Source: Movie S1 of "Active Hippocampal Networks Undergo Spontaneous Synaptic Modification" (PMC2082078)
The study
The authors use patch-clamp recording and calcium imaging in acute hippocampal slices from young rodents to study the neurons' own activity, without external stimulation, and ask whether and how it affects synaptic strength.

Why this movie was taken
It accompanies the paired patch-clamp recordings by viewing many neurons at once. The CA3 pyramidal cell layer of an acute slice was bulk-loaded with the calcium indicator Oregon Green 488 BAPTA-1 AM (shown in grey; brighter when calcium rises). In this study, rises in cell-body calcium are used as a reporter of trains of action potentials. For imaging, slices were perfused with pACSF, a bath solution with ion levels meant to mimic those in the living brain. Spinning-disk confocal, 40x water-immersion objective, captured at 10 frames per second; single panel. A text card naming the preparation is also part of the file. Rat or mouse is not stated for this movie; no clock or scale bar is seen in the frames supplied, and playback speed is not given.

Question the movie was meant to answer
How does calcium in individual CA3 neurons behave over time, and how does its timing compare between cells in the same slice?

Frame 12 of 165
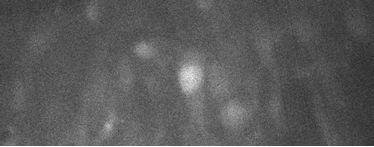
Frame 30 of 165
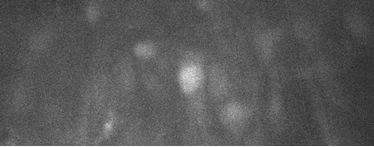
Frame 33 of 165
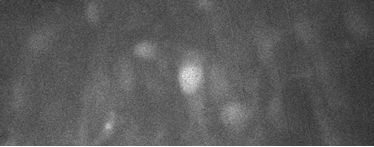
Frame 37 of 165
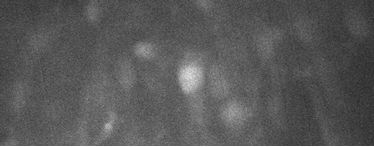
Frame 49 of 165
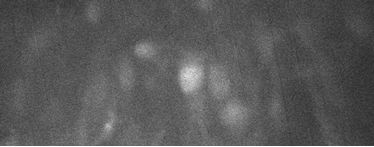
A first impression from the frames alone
A slow core ensemble of three separated neurons may recur every 2 to 3 seconds, beneath the four broad groupings. Seen: the elongated end cell and the far upper cell brighten together near frames 33, 54, 86, 113, 135 and 157. The faint soma beside the central cell joins near 55, 87, 112, 136 and 157. The notes count broad groupings only at 33, 86, 113 and 157. Adding the smaller events at 54 and 135 fills the gaps and leaves intervals of about 21 to 32 frames, roughly 2 to 3 s if playback keeps the capture rate. Inference: the broad groupings may be occasions when one small, slowly recurring subset recruits extra cells, rather than unrelated coincidences. The cells are far apart and other cells are quiet at some of these times, so light spill is an unlikely full explanation. Similar intrinsic periods could still hold independent cells in step for a few cycles.

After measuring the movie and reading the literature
Three distant brain cells repeatedly light up together
In one 16-second clip of a hippocampal slice, three widely separated nerve cells lit up within about 0.3 seconds of each other at five of the slowest cell's seven events, more often than their separate rhythms predict, but whether they form a special group beyond shared network bursts is not settled, and the paper already shows that some distant cells are correlated.

The pattern seen by eye is in the pixels. The elongated end cell (E) gives seven clean calcium transients, 21-31 frames apart: 2.1-3.1 s if playback keeps the 10 Hz capture. The far upper-right cell (J) rises within three frames of the last six, and the faint soma beside the central cell (F) within two frames of five of those. All three meet within three frames at 5 of 7 E events, within two at 4, within one at only 2. J also fires three times, and F twice, without E.

Spill and artefact do not explain it: correlation maps show separate soma-shaped spots, cells lying between do not follow E, and frame differences are steady apart from the end fades.

Chance among regular rhythms is the first rival. Against surrogates that keep each cell's rhythm, the trio's coincidence has p 0.001-0.01 after correction over 84 triplets. E-J and F-J alone do not survive correction; E-F does only in some versions. Median intervals differ (25, 22.5, 17.5 frames), so equal clocks holding step is a poor account.

General population events are the stronger rival. Coincidence is above chance across all nine cells, and the background brightens at 33, 59, 112, 157 and, by eye, 87, as a shared network event would produce (inference). When events are exchanged between cells, keeping population timing, the trio still ranks first of all triplets but is not significant at one frame (p 0.16-0.25) and only modestly so at two (p 0.02-0.04). The trio also meets at 55 and 134-136 without a background rise (p 0.04 after correction), but these are two events and the upper-left cell matches E there too.

A core that recruits others is not shown. The event at 59 lacks all three, F misses 34, a fourth cell (I) joins as many population events as E or J, and no cell consistently leads. Clock reset was tested and not supported. Blockers and long recordings are untestable here, so mechanism is open.

The best reading is intrinsic rhythms partly aligned by shared events. The paper proposes as much, reports rhythms under blockers in 6 of 9 cells (Fig 1C), in-phase pairs in a minority (Fig 6), and changing correlated sets with long links (Fig 8). It does not plot this trio. Related work finds more synchrony in the same bath and recurring dispersed sequences in CA3 cultures. This is a modest, visible case of known partial synchrony.

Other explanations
1. Independent oscillators with similar periods meeting by chance (about 25%). For: 7-9 events per cell; trio picked after viewing; E-J alone fails correction; the paper reports oscillations in CNQX/AP5/picrotoxin in 6 of 9 cells (Fig 1C). Against: triplet family-wise p 0.001-0.01; differing median intervals.
2. General population events alone, with E, J and F as frequent participants (about 45%; the leading simple account). For: all-cell coincidence above chance and neuropil transients; trio excess not significant at 1 frame when population timing is kept. Against: 2-frame result p 0.02-0.04, and alignment at 55 and 134-136 without a detected neuropil rise.
3. Reset by a population event, then a second meeting one cycle later (34 to 55; 112 to 134). Not supported: intervals ending at population events not shorter (0.95 vs 1.01, p 0.25).
4. Light spill, brightness or focus artefact (<3%). Against: local background subtracted; correlation maps show separate soma-shaped spots; B and G lie between and do not follow E (p 0.59, 0.19).
5. Repeated or spliced frames (<1%): frame differences steady apart from end fades.

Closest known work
Nearest: PMC2082078 (source, opened): Fig 8 shows correlated multi-cell subsets with long links in the same preparation; Fig 6B in-phase pairs. Left as new: only the event-by-event account of this trio in Movie S1 and its test against rhythm- and population-preserving surrogates.
PMC2464818 (opened at passages): in the same ionic conditions neurons became more synchronised in time; entropy measures, no named small subsets.
PMC3689151 (opened at passages): CA3 slice cultures at 500 Hz; multineuronal sequences repeat above chance with sparsely dispersed participants and occasional population synchrony; culture and millisecond sequences, not slow 2-3 s cycles.
PMC5487389 (abstract in search only): recurrent CA3 population bursts in neonatal slices; a lead for the neuropil events, not tested.

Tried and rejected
Upper-left soma as the 'far upper soma': about 12-frame rhythm, E-triggered rise nil (p 0.53). Phase reset: not supported. First count of non-population matches (2 of 4, p 0.07) was a Boolean-sum bug; corrected 4 of 4. Circular shift of those two events alone: F p 0.02, J p 0.053, so weak by itself. Cell H (fast, 7.5 frames) failed automatic detection, was added by a simpler detector and left out of the a check test; the exchange test gave similar answers with and without it. E leading the others: lags of both signs. The neuropil event at 87 was not found by the detector and was set by eye; counts out of 5 include it. Circular-lag trace test: E-F and E-J p 0.006, F-J 0.02, but with maxima elsewhere of 0.42, 0.41 and 0.31 (F-J zero-lag 0.26).

